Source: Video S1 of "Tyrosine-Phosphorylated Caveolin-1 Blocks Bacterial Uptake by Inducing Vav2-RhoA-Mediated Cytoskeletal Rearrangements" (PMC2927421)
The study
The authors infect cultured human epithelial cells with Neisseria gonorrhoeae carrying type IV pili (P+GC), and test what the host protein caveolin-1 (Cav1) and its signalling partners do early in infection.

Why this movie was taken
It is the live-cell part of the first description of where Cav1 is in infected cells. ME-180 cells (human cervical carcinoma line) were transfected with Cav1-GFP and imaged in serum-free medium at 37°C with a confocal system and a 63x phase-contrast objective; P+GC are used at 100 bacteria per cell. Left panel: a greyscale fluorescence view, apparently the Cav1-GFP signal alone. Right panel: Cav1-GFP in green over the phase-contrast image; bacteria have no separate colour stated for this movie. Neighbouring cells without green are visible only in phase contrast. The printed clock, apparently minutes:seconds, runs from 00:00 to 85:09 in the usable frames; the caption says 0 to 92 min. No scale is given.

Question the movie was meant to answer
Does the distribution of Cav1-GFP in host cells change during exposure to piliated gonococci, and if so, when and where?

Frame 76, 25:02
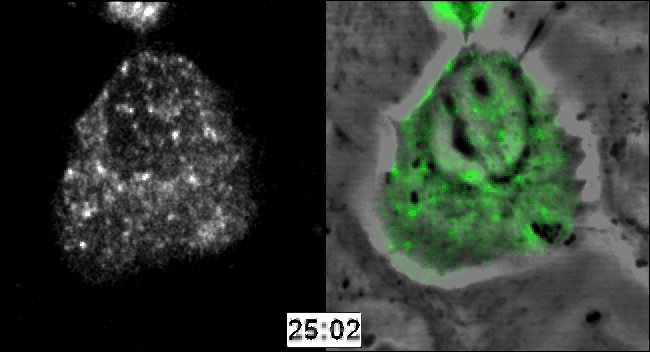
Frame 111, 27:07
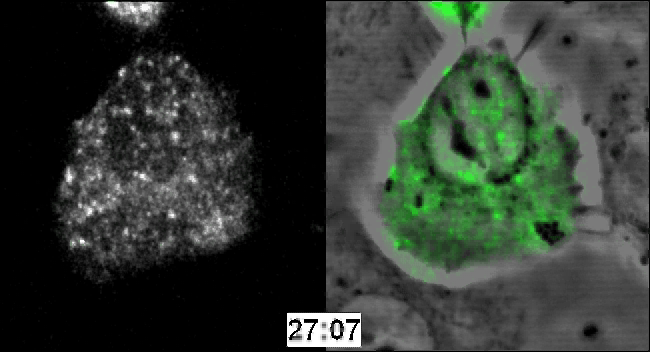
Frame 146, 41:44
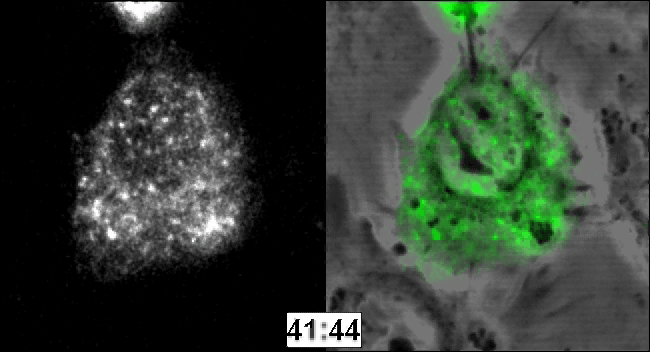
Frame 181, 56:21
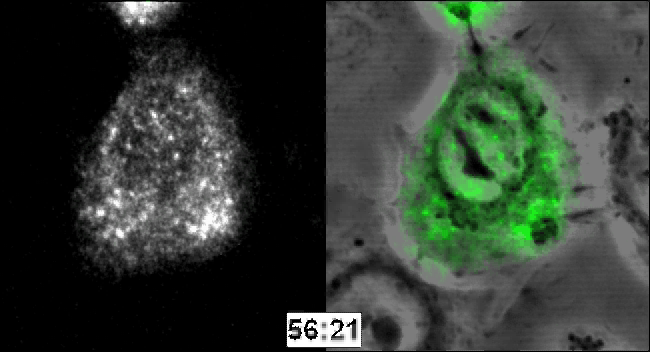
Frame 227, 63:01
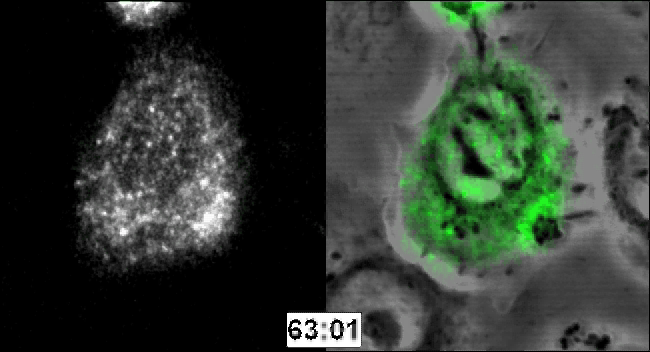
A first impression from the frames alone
Cav1 moves from beneath the colony to its cell-body side and then becomes a stable ridge. Seen: around 20-27 min the Cav1-GFP patch overlies the colony. By about 60 min it is a crescent on the nuclear side, and from about 65 min a nearly straight ridge that persists to 85:09 while puncta elsewhere keep moving. Inference: early capture under the bacteria may give way to a separate edge structure, such as an actin-linked barrier, a membrane fold or a boundary that stops Cav1 entering the thin margin. Simple recruitment by contact would be expected to stay under the whole colony. Opaque bacteria and an unknown focal plane are the main alternatives.

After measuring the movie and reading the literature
Caveolin beside bacteria shifts to colony's inner edge
At the one large clump of gonococci that could be measured in one infected cell, the host protein caveolin-1 leans toward the cell body within minutes, and after about an hour its brightest part lies at or just outside the clump's inner edge and rearranges slowly while the cell shrinks.

This rests on one large colony in one cell and one movie. No test of cause was possible: there is no actin, membrane marker, depth series or FRAP.

A clump of piliated gonococci settles on the broad margin of a dim Cav1-GFP cell and collects Cav1. The first reader saw Cav1 begin beneath it, move to its cell-body side and set into a stable ridge.

The colour panel hides green wherever bacteria are dark, so the apparent hole is partly made by the display. I used the grey fluorescence panel, aligned to the overlay, and left out frozen frames.

A real change remains. Around 20-23 min Cav1 is equally bright under the clump and along its nuclear rim (1.74 and 1.69 times the rest of the cell). By 78-86 min the rim is 2.57 and the area beneath 1.50, and the peak lies 1.2 colony radii from the centre instead of 0.44. The direction holds in 9 of 9 choices of threshold, alignment and window. At similar distance from the cell edge the peak still moves from 8 to 18 pixels.

Several results narrow the claim. The nuclear bias is present by 23-26 min and partly reverses at 42-48 min. The clump grows by about half in radius, and relative to it the centroid offset at 31-36 min is already near the late value. Cav1 never leaves the area beneath. The patch is as elongated early as late, so a new straight ridge is not shown. Persistence is supported: pattern correlation over 30 frames is 0.55 there against 0.16-0.27 elsewhere, with some saturation. Smaller dark objects in the same cell show no consistent asymmetry.

The likeliest account is ordinary recruitment on the host side of a clump at a contracting edge. The source paper shows this geometry: Figure 1B is this same cell, with Cav1 on the nuclear side at 45 min, and Figure 2 shows gaps and an actin layer between bacteria and Cav1.

The main rival is Cav1 gathering at a retracting edge, known from rounding mitotic cells. Fibres leave this flank, but bottom and left rims are dim, and the paper's Cav1 recruitment survives Rho inhibition. A barrier, fold or thicker cytoplasm cannot be separated.

The end state is published. What I did not find in print is the timing of the shift, its reversal and the persistence. It is a modest lead.

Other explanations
1. Retracting-edge accumulation, about 20%. For: dark fibres leave the flank above the colony and late signal runs up it; Cav1 gathers at retracting edges in mitotic rounding. Against: rim signal is highest in the colony sector (1.3-1.5 at 30 degrees against roughly 0.6-0.9 on bottom and left rims in the last four time bins); no sign of mitosis; the paper finds Cav1 recruitment without Rho activity (Fig 5B) and RhoA activation peaking at 5 min, back to baseline by 15 min (Fig 5A), which gives no support for a late RhoA-driven step.
2. New edge structure or diffusion barrier, as first read, about 10%. For: peak moves outside the colony and persists. Against: Cav1 remains 1.5-fold under the colony; nothing here marks a barrier; no new elongation.
3. Fold, local thickening or focus effect without specific enrichment, about 10%. For: no membrane marker, single plane, cell rounding. Against: no Cav1 recruitment by non-piliated bacteria (Fig S1A), relevant to recruitment but not to the late shift.
4. Overlay artefact: explains the sharp hole and crispness, not the grey-panel shift.
5. Growth/arrival of bacteria moving the colony centre: part of the shift; small groups seem to join on its nuclear side around 34-45 min, and the 42-48 min recentring may be partly this.

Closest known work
PMC2927421 (source, opened): nearest. Same cell, final nuclear-side geometry and Cav1 inside an actin layer; lacks the timed shift, reversal and persistence, which are what is left as new (n = 1 colony).
PMC4910015 (opened passages): RFP-caveolin-1 gathers at rapidly retracting edges, correlating with retraction speed better than a membrane marker; mitotic HeLa, no bacteria.
PMC3662692 (opened passages): Cav1 at attachment sites of piliated gonococci, actin beneath microcolonies; no such time course found.
PMC3038865 (not opened, abstract opening only): actin and ezrin accumulate below pilus-coated beads; not Cav1.
PMC6863396, PMC11509677 (not opened, abstract openings only): caveolae at the rear of migrating cells; no bacteria.

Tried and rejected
Red-channel segmentation spread into dark cytoplasm late (area above 2000 px); replaced with green corrected for fluorescence. First nuclear tracking crashed; replaced by accumulated template matching, which can drift, so the nucleus-frame result (42-48 to 60-66 min: colony 3.4 px, Cav1 7.8 px upward) is supporting only. The overlay hole was rejected as evidence. Elongation gave no trend. Small left-side objects: no consistent asymmetry. Threshold and registration choices change sizes but not direction, 9 of 9 variants.

